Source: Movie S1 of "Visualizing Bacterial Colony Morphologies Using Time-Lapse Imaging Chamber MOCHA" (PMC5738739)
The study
The authors build a humidified chamber (MOCHA) holding a double-decker glass petri dish, in which a paper wick brings water from the lower dish to the agar above, and use it to film microbial growth at the colony scale.

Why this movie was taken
It is an artistic demonstration. Three bacteria were inoculated as a tree: Arthrobacter agilis (red, carotenoid-producing) as streaks for the stems, Nesterenkonia sp. (yellow) as streaks for the leaves, and Bacillus subtilis E42 for the flowers. Colours are natural, with no fluorescent markers. One dish is seen from above by an ordinary camera, with a thermometer at left and a timer at right, turned sideways. The general methods give rich agar, one picture every 10 min and a chamber at 22-25°C. The timer reads 00:00 13 in the first frame and 38:53 54 in the last; it may have passed 100 h and restarted, so the total duration is unsure. No scale bar.

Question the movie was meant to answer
How does the growth of the three bacteria on one plate unfold over time, in speed, timing, shape and colour?

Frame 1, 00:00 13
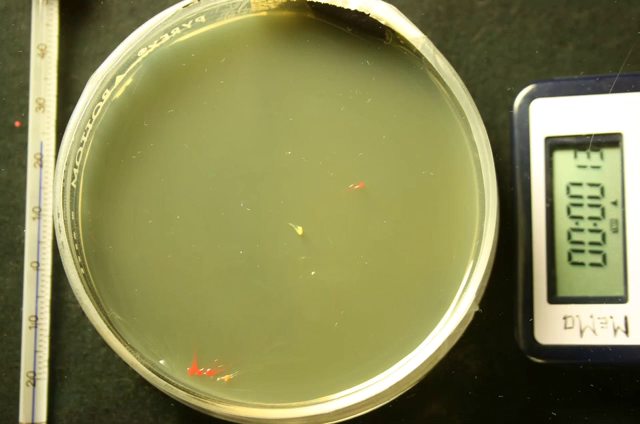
Three bacteria share one agar plate, each placed as living ink: *Arthrobacter agilis* streaked as stems, *Nesterenkonia* as leaves and *Bacillus subtilis* as flowers. Each cell takes up nutrients diffusing through the agar and divides, and its descendants pile up until the layer is thick enough to see. The wick keeps the agar moist, so growth need not stop through drying. *A. agilis* is known to hold C50 carotenoids in its membrane [PMC8709818], so its colour reports both biomass and pigment per cell. *B. subtilis* can spread by flagella and build a matrix-bound, wrinkled biofilm, whereas the two actinobacteria generally make compact, slower colonies. The film therefore compares when each species appears, how far it expands and how its pigment develops, while neighbours draw on the same food.

At 13 s the populations are inoculated but still too sparse to see, and the tree is almost entirely invisible. The exceptions are a few clumps: red, carotenoid-rich material, probably *A. agilis*, near the dish edge and farther in, and a yellow fleck, probably *Nesterenkonia*, near the centre. A distinctly orange clump beside the red base matches neither, so it may be a further, unlisted strain used for the ground. These cells must have made their pigment in the source culture, so the clumps show transferred biomass, not growth here. No *B. subtilis* can be identified yet. The thermometer reads about 23°C, which suits steady but unhurried growth.

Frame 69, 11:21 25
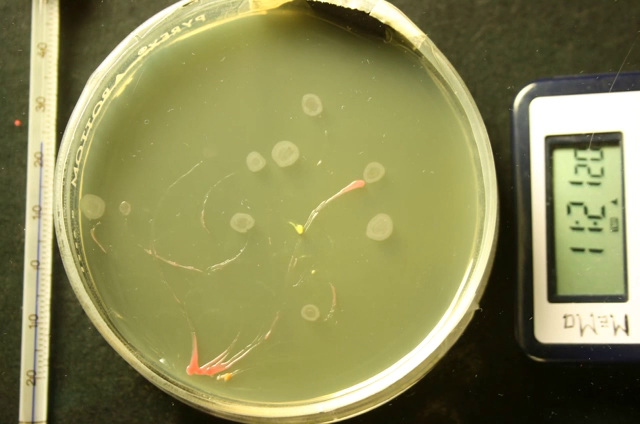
*B. subtilis* has gone from invisible to a set of pale, rounded flower patches, because its cells have divided until each lawn is dense enough to scatter light. The patches surface as faint outlines between about 5:40 and 7:20, sharpen by 9:20 and fill in by 11:20. Because they emerge at nearly full width, the cells are mainly thickening the area where they were placed, with little outward spread. The rims show first, probably because drying drops left more cells there or because edge cells get fresher nutrients.

*A. agilis* becomes visible earlier where it was thickly seeded: the streak toward the central *Nesterenkonia* fleck is traceable by 4 h, and thinner stems follow. That lead reflects inoculum density and pigment, not necessarily faster division. Its original clumps broaden and turn paler pink, so new cells probably outpace carotenoid accumulation. The *Nesterenkonia* fleck thickens only slightly, and the leaves are not yet clearly yellow.

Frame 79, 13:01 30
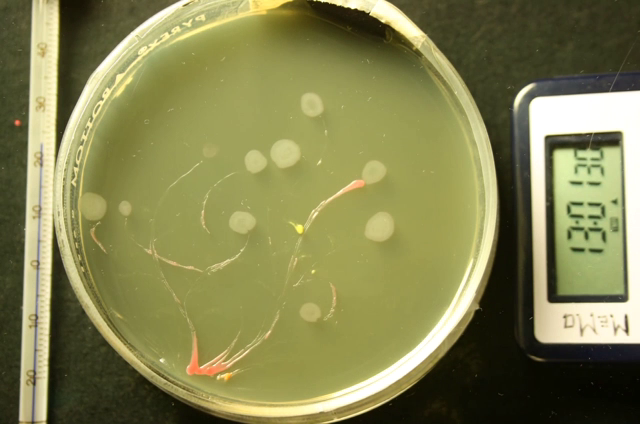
*B. subtilis* is thickening its flowers into nearly uniform lawns. The dim centres that made the patches look ringed at 11:21 fill in steadily until most discs are evenly opaque, so the interior cells are still dividing and catching up with the rim. This suggests that food is not yet limiting beneath them, and that the early ring reflected where cells were deposited more than starvation inside. The largest lawn widens only slightly, so vertical build-up still dominates over spreading. A fainter patch at the tip of a left-hand stem, barely detectable before, is now distinct; it is probably a thinly seeded flower that needed more doublings to show.

*A. agilis* joins its broken streaks into longer stems, including the one rising from the pigmented base toward the left branches. The thin parts remain pale and only thicker spots look pink, as expected if colour needs depth of cells or time to accumulate carotenoid. *Nesterenkonia* adds little beyond slightly stronger flecks.

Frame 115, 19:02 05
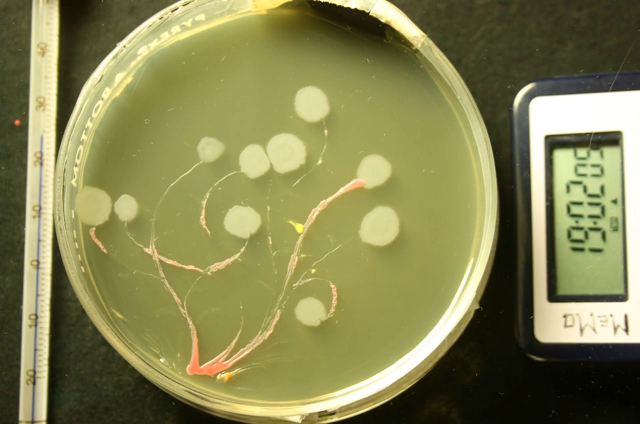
*B. subtilis* has shifted from mainly thickening in place to spreading outward. Its lawns turn denser and whiter by about 16 h, and their edges keep advancing to 19 h. The small left-hand flower widens by about 70%, while the largest gain about a third. The absolute gain is similar, as expected when well-fed rim cells drive expansion. Growth pressure, sliding or some motility could all contribute; this view cannot separate them. The thermometer also climbs from just under 23 to above 24°C after about 16 h, so warmth may add to the quickening. The late flower at the stem tip is also filling in, still behind the others.

Neighbours now shape the lawns. The two adjacent central flowers flatten toward each other across a narrow gap, probably through shared nutrient depletion or self-made inhibitors. Flowers reaching *A. agilis* stems develop notches there, suggesting a physical obstacle or local competition.

*A. agilis* fills in stems and fine twigs, and its thicker streaks turn pinker, so pigment-bearing biomass is accumulating with little sideways spread. *Nesterenkonia* begins to show beyond its yellow flecks: the thinly seeded curved leaves beside the trunk become just traceable, still almost without pigment.

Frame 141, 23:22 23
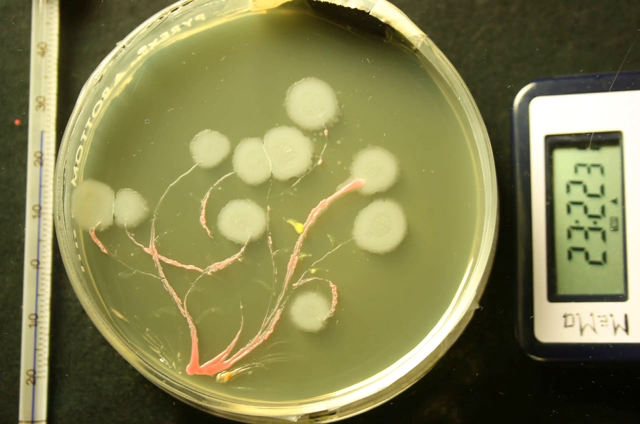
*B. subtilis* is now spreading faster: most flowers widen by a quarter to two fifths in just over four hours, and the whole rim advances. The thermometer peaks near 25°C in the same hours, which may help. Edges that were smooth at 19 h turn soft and finely scalloped, most clearly after about 22 h, while denser centres stand out from thinner margins. Cells at the front are probably moving outward as a thin layer before thickening, by sliding or flagellar motility. Faint satellite spots beyond some upper flowers may be escaped cells or stray inoculum.

The paired central flowers meet by about 21 h, and the left-hand pair between about 22 and 23 h. Each pair keeps a thin, bright seam, perhaps a ridge of crowded cells. Contact shows that the depletion or inhibition I suggested earlier was not enough to keep them apart. Lawns also close around *A. agilis* stem ends, and a pale margin starts to creep from the upper right-hand flower along the thick stem, so that stem may guide growth as well as block it.

*A. agilis* becomes somewhat pinker but barely widens. *Nesterenkonia* leaves brighten from barely traceable smears into thin, pale green-yellow patches, so their sparse cells are still doubling. Fine amber streaks, the unlisted ground material, emerge around the tree base.

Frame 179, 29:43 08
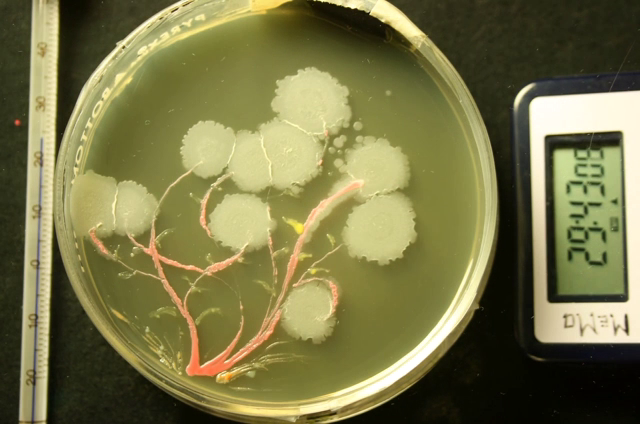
*B. subtilis* reaches its fastest spread at about 24-26 h and then begins to ease, while its fronts break into lobes. The plate cools from about 25 to 24°C meanwhile, so temperature may contribute alongside nutrient use. Scallops sharpen from about 25 h and become rounded bulges by 29:43, probably because slightly faster rim sectors reach fresh nutrients or wetter agar first and then pull ahead. The top and upper-left flowers meet the central pair by about 27-28 h, and the right-hand pair makes ragged contact soon after. Bright, lasting seams suggest that the fronts pile up as ridges more than they mix. The satellites are now discrete round colonies, so they are living founders, though their origin remains unclear.

A pale margin lines the thick *A. agilis* stem by about 25 h, well ahead of the flower's own front. This is probably *B. subtilis*, either running along the streak or smeared there at inoculation. In other work its surfactin draws liquid along sharp corners at millimetres per hour [PMC9603562], which a streak's wet edge could allow here.

*Nesterenkonia* leaves thicken into faintly yellow patches along the branches. *A. agilis* deepens in pink. Small greyish colonies, of uncertain identity, enlarge among the amber streaks at the base.

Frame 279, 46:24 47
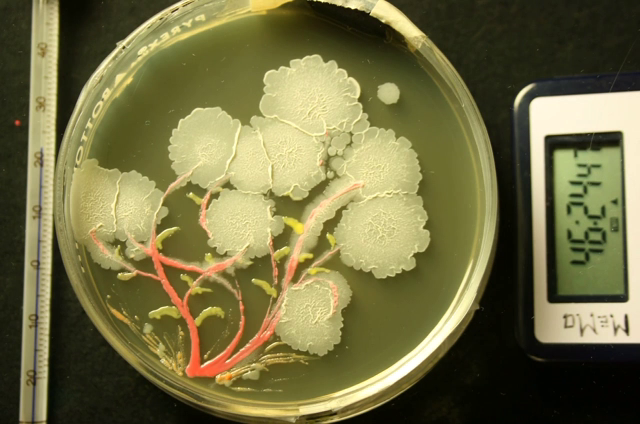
*B. subtilis* is shifting from spreading to building a wrinkled biofilm. Fine folds appear in the inner part of the top and central flowers by about 32-35 h, then reach most others by 46 h, strongest in their oldest, thickest regions. In other *B. subtilis* biofilms, growth within a stiff polysaccharide and protein matrix builds compression that buckles the sheet, often where cells have died; that is probably happening here. Expansion slows steadily throughout, to about half its peak rate by 36-38 h and a fifth to a third by 46 h. Falling nutrients or matrix investment could explain this; the plate also cools from about 24 to 22°C, probably too little to account for it alone. Lobes deepen, contact seams persist, and crowded satellites barely enlarge while the isolated one keeps widening.

The film beside the thick *A. agilis* stem lengthens and gains a lobed edge like the flowers', strengthening the case for *B. subtilis*. Similar films appear from about 38 h along other branches and at the foot of the right-hand stem, apart from any flower, so cells may also have travelled unseen or been streaked there.

*Nesterenkonia* leaves thicken into opaque yellow patches, while exposed *A. agilis* stems redden as carotenoid-bearing biomass accumulates. The greyish colonies among the amber base streaks roughly double in area.

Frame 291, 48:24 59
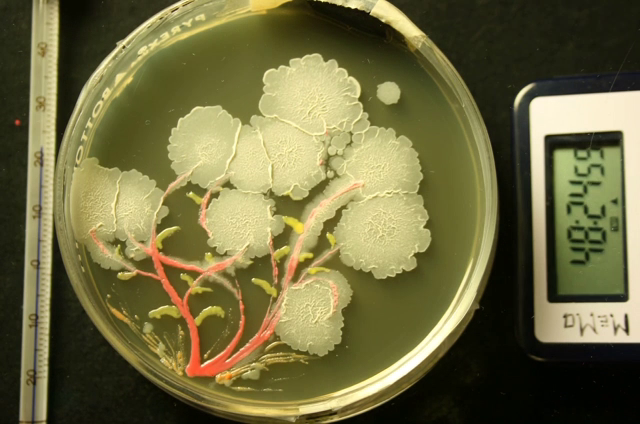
*B. subtilis* changes little in its flowers over these two hours: their free edges still creep outward, by only about 1-3% of their radius, against roughly a third in width in four hours at their fastest. That supports the slowdown noted earlier, though the movie cannot tell falling nutrients from greater matrix investment. What advance remains is on edges facing open agar, clearest on the outer side of the upper-left flower and around the isolated satellite, while the seams between touching flowers stay put. Colonies probably keep growing where fresh food still diffuses in and stall where a neighbour has drained the same agar and blocks the way. The pale films beside *A. agilis* stems broaden a little as well, so growth along the stems continues.

The folds keep the same pattern, so the matrix appears to hold wrinkles in place once they form. The upper-left flower's outer sector remains smoother than its wrinkled interior, consistent with younger, thinner growth there.

*A. agilis* stems redden very slightly, and *Nesterenkonia* leaves show no measurable change in width. A very faint haze near the right-hand rim, on agar that was never streaked, may be the first sign of a newcomer.

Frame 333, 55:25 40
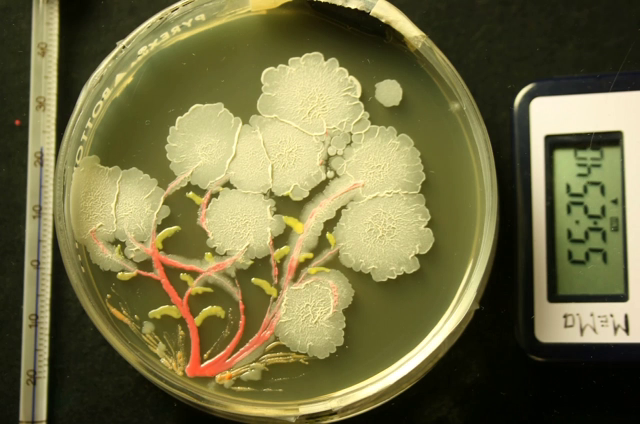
*B. subtilis* flowers are still slowing but have not stopped: their free edges advance by about 2-7% of their radius in seven hours, roughly a tenth to a quarter of the peak rate, with no burst. Bare agar still surrounds the outer lobes, so space is not what holds them back. More likely, depleted or waste-laden agar beneath and just ahead of the rim is slowing division, or drier agar and stiffening matrix are resisting spread.

The isolated satellite's rim advances about as far as those of the large flowers, which widens this small colony by nearly a fifth. That fits growth by a narrow rim and not by the whole colony. It stays smooth while the flowers keep their folds, so wrinkling probably needs a thicker or larger film, if the satellite is the same strain.

A newcomer becomes clear on unstreaked agar by the right-hand rim: a faint haze grows into a fuzzy, brightening spot. Its soft edge differs from the sharp *B. subtilis* margins and suggests a contaminating mould. Another pale spot begins below the tree base.

*Nesterenkonia* leaves broaden by about 6%, and the pale films keep widening beside *A. agilis* stems, so neither growth on the stems nor the leaves has reached a plateau.

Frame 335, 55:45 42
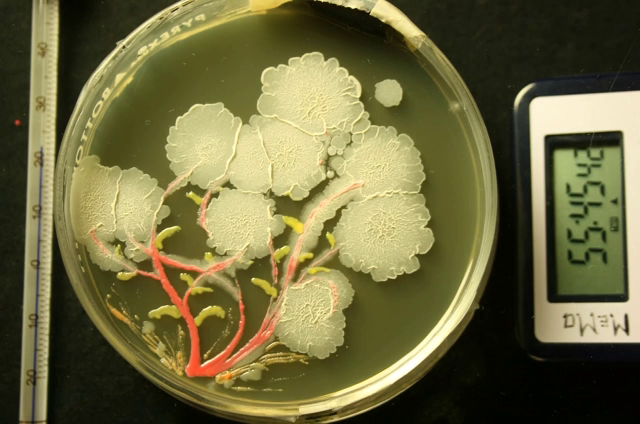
None of the three populations visibly changes over these 20 minutes. *B. subtilis* keeps the same lobed margins, folds and contact seams, and its isolated satellite is no wider. At the recent creep of a few per cent in seven hours, a flower would widen by only about 0.2-0.3%, too little to resolve here. The stillness therefore fits continued slow growth and cannot show that division has stopped. Rim growth, or cell turnover inside the matrix, could continue unseen. It does rule out any fast swarming burst at the edges, even though bare agar remains.

*A. agilis* stems and *Nesterenkonia* leaves also hold their width and colour. Stable colour over so short a time means no measurable gain or loss of pigmented biomass, though these cells may still be dividing.

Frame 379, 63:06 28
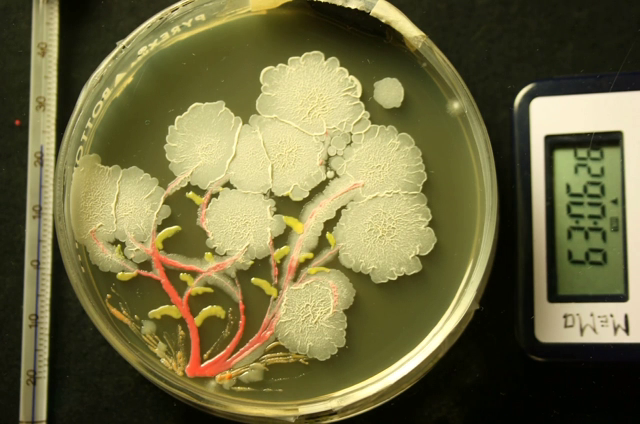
The probable mould near the right-hand rim is now spreading fastest on the plate. The fuzzy spot, already established at 55:45, extends its halo by about a third and brightens at its centre by 63:06. In moulds, hyphae extend from their tips and branch outward from one spore; they cannot be resolved here, so an unusual bacterial colony remains possible. The pale spot below the tree base brightens in the same fuzzy way. A third founder, small and sharp-edged, surfaces near the upper rim.

Such growth shows that this outer agar still supports life, at least for these organisms. That favours local depletion or matrix stiffness over plate-wide exhaustion or drying as the brake on *B. subtilis*. Its flowers still creep outward by about 1-5% at free edges, and the isolated satellite widens by about a tenth. Folds and seams persist, and I see no response to the newcomer, which has not reached them.

*Nesterenkonia* leaves broaden by about 6%, so they are still accumulating cells. Pale film, probably *B. subtilis*, widens beside the upper *A. agilis* branches and begins to veil their red; the lower trunk stays exposed.

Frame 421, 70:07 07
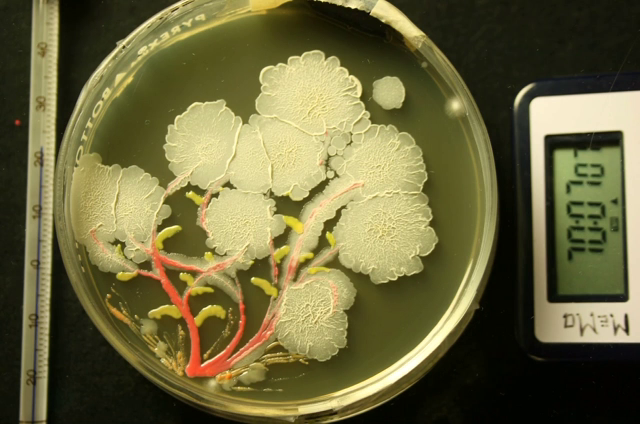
The probable mould is still the fastest-spreading organism on the plate. Its fuzzy outer edge widens by about a fifth in seven hours, while its dense core grows by roughly a third. This fits a young mycelium: in moulds generally, hyphal tips extend into fresh agar while branching behind them thickens the middle. Individual hyphae remain unresolved, so its identity is still inferred. The fuzzy patch below the tree base also brightens and is probably a second mould. The small spot near the upper rim widens but stays round and sharp-edged, more like a late bacterial colony.

*B. subtilis* flowers gain only about 1-3%, mainly at free lobes, while the isolated satellite gains about 7%. A similar small rim advance adds a larger fraction to a small colony, and the satellite also has fewer neighbours draining its food. Its edge facing the newcomer shows no flattening or retreat, so any diffusible antagonism has no visible effect yet. Folds and seams persist.

*Nesterenkonia* leaves broaden by another 3-10%, and those beside the trunk base start to turn from lemon toward tan. Pale film keeps creeping over the upper *A. agilis* branches, reducing their exposed red.

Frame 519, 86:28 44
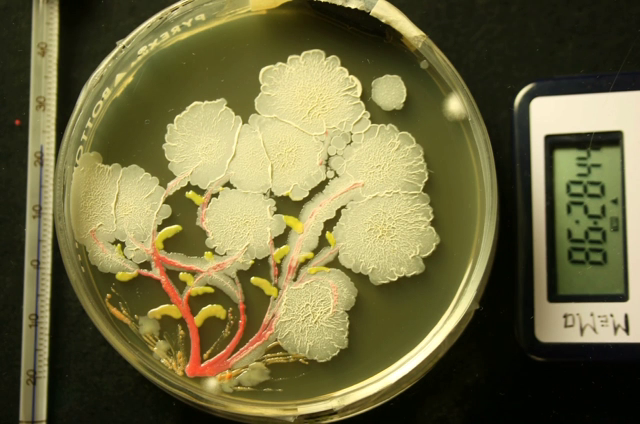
The probable mould is now thickening more than it spreads. Its outer edge widens by only about a quarter in 16 hours, slower than in the previous seven, while its centre becomes a dense, opaque core more than half as wide again, with a soft fringe. In moulds generally, older mycelium branches and raises aerial hyphae, which would scatter more light; that is probably happening here. Its nearness to the dish edge, or local nutrient use, may be slowing the front. The fuzzy patch below the tree base brightens in the same way. The sharp-edged spot near the upper rim widens by about half, so it is a living late founder, probably bacterial.

*B. subtilis* flowers creep only about 1-2% wider, still at free lobes, and the isolated satellite gains proportionally more. Neither shows retreat near the newcomer, so no antagonism is visible. Folds and seams hold, consistent with a stiff matrix.

Growth has not ended elsewhere. *Nesterenkonia* leaves broaden by up to a sixth, and the pair beside the trunk base turn tan, most at the tip touching a greyish base colony. Pale film spreads over the upper *A. agilis* branches, whose exposed red shrinks by about an eighth; in other pairings *B. subtilis* engulfs neighbouring colonies [PMC5515258].

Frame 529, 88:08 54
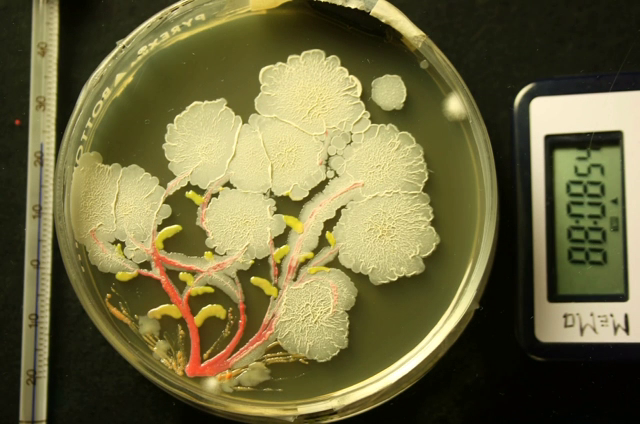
None of the populations on the plate changes measurably in these 100 minutes. At their recent pace, the *B. subtilis* flowers would widen by only about 0.2% and the probable mould by about 2%, both near or below what this view resolves. The stillness therefore fits continued slow growth as well as arrest, but it argues against a late burst of spreading or a sudden collapse. Folds, lobes and seams all hold, so the biofilm shows no sign of breaking up or dispersing, as ageing biofilms sometimes do.

*A. agilis* stems crossed or bordered by *B. subtilis* films keep some pink, including the curved stem inside the lowest right-hand flower. Part of their pigmented material has persisted through overgrowth, though colour alone cannot show whether those cells are alive. *Nesterenkonia* leaves keep sharp edges, and the late colony near the upper rim is no larger.

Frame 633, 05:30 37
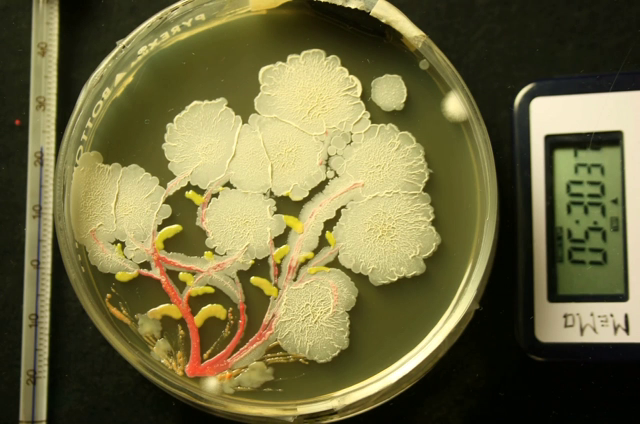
The timer passes 100 h and restarts, so this interval is about 17 hours. *B. subtilis* flowers are close to a standstill, creeping by about 1-3% at free lobes. The probable mould is slowing too: its outer edge gains only about 6%, while its dense core grows by about a quarter. Its hyphae may be reaching the dish edge or using up nearby food. The late colony near the upper rim widens by about 15%, so it is alive. Seams and folds keep their pattern, so the matrix still holds the film's shape.

The actinobacteria are still changing. *Nesterenkonia* leaves broaden by about 2-10%, and the pair at the trunk base turn more tan. On *A. agilis*, pale film veils more of the upper branches, cutting their exposed red by about a tenth, and a thin pale margin forms along the free curved stem. Small, pale bumps also appear on the upper trunk and on the stem base. They may be papillae, new subclones growing out of an ageing population, as seen in ageing *B. subtilis* colonies [PMC6722413], or foreign cells or crystals; this view cannot decide. The lower trunk keeps its red, although viability cannot be judged from colour.

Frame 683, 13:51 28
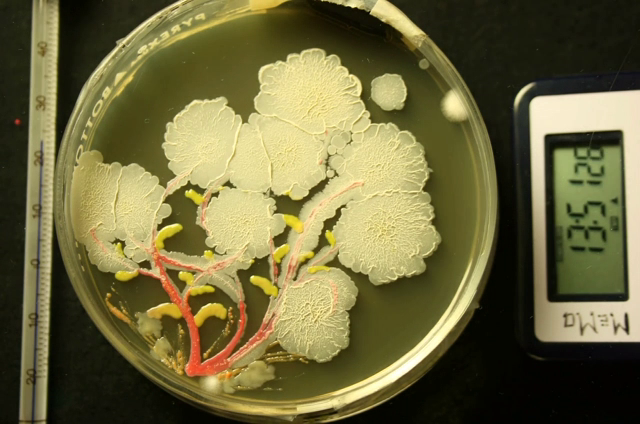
*B. subtilis* flowers have reached a visible standstill over more than eight hours. Even the free lobes of the right-hand flowers, which face a wide strip of bare agar, hold the same outline throughout. At the previous interval's pace they would have widened by about 1% or less, so very slow rim growth could still go unseen. Folds and contact seams also keep their pattern, so the matrix is neither buckling further nor visibly breaking down. The isolated satellite and the late colony near the upper rim keep their size, and the probable mould's outer edge stays put.

*A. agilis* is less static. The pale bumps on its trunk become clearer and the pale margin along the free curved stem whitens and thickens, so some cells there are probably still growing, whichever population they belong to. *Nesterenkonia* leaves barely widen, but the leaf touching the greyish base colony turns more tan at its tip. That local change looks more like pigment ageing or a neighbour's influence than lighting, which would act on every leaf alike.

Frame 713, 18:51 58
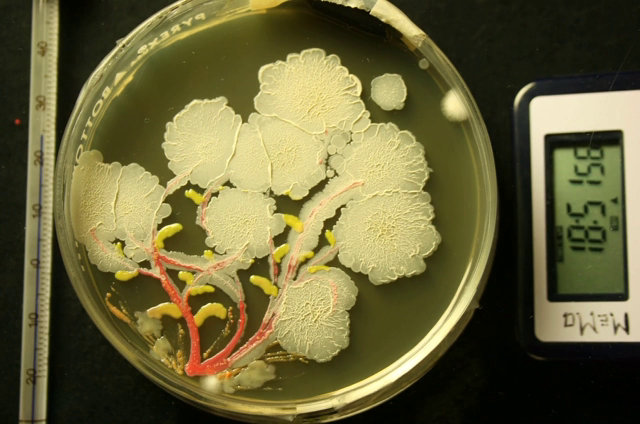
*B. subtilis* flowers stay at their visible standstill for another five hours, with free lobes, folds and seams unchanged. The isolated satellite, the probable mould and the late upper-rim colony also keep their outlines. The thermometer has risen to about 24.5°C, some 2°C warmer than at 05:30, yet the flowers do not resume spreading. Cooling is therefore unlikely to be what stopped them. Local food depletion, accumulated waste or a stiff, drier film remain likelier, though growth this slow could escape detection over five hours. In other *B. subtilis* biofilms, starving cells often form dormant spores at this stage. That may be happening here, but it would not show at this scale.

The pale bumps on the *A. agilis* trunk and stem base stand out more, which suggests slow local growth on an otherwise stable streak. The two largest *Nesterenkonia* leaves, beside the trunk base, widen by about 4%, close to the limit of this view, while the others hold. Small populations thus still change slightly after the large films have stopped.

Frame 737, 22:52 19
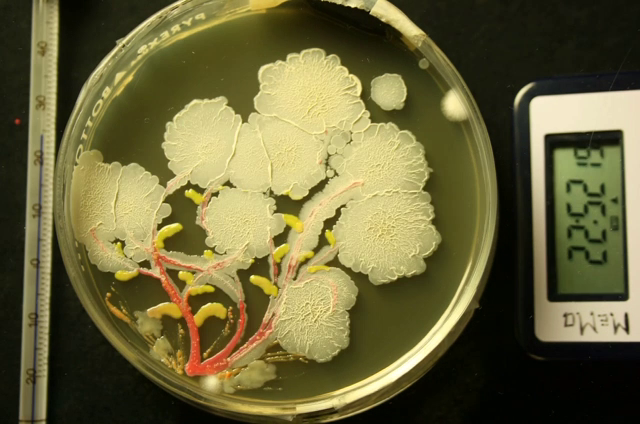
None of the populations grows measurably over these four hours, which extends the flowers' standstill to roughly 17 hours. *B. subtilis* keeps its free lobes, folds and contact seams, including where the right-hand pair faces open agar, although the plate stays warm at about 24.5°C. The probable mould and the isolated satellite also hold their outlines. Four hours was once enough for flowers to widen by about a third, so any remaining expansion must be far slower than at its peak. Division balanced by death, or dormancy, could both lie behind this, and the view cannot separate them.

Upper *Nesterenkonia* leaves stay sharply yellow even where they touch *B. subtilis* films, so those borders show no clearing. The leaf touching the greyish base colony is tan at its tip, so neighbours may differ in effect. The lower *A. agilis* trunk stays red beneath its pale bumps, while the upper branches remain partly veiled. This pattern records earlier competition and overgrowth, which probably helped set where each population stopped.

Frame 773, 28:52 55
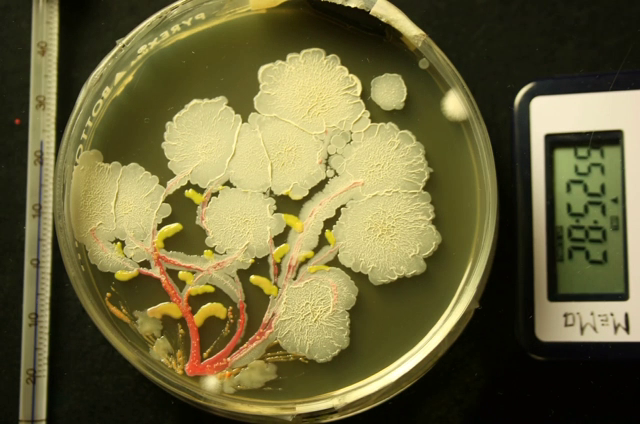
*B. subtilis* flowers remain at their visible standstill for six more hours, which brings the stretch without measurable spread to about 23 hours. They keep the same lobes, folds and seams, and the isolated satellite is no wider. The persistent folds suggest that the matrix still carries the film's shape whether or not its cells are dividing. The wrinkling therefore records earlier growth and says little about present activity.

The probable mould also keeps its dense core and soft fringe without widening, and the fuzzy patch at the tree base stays the same size. A young mycelium with food ahead of it would normally have advanced noticeably in this time, so local depletion or confinement by the dish edge remains likely. The thermometer reads about 1°C lower, too small and late a dip to explain an arrest that began earlier.

The pale bumps on the *A. agilis* trunk and stem base persist in the same places and look slightly fuller, so they are lasting structures and not glints. The two largest *Nesterenkonia* leaves may gain a few per cent in width; the others hold their borders.

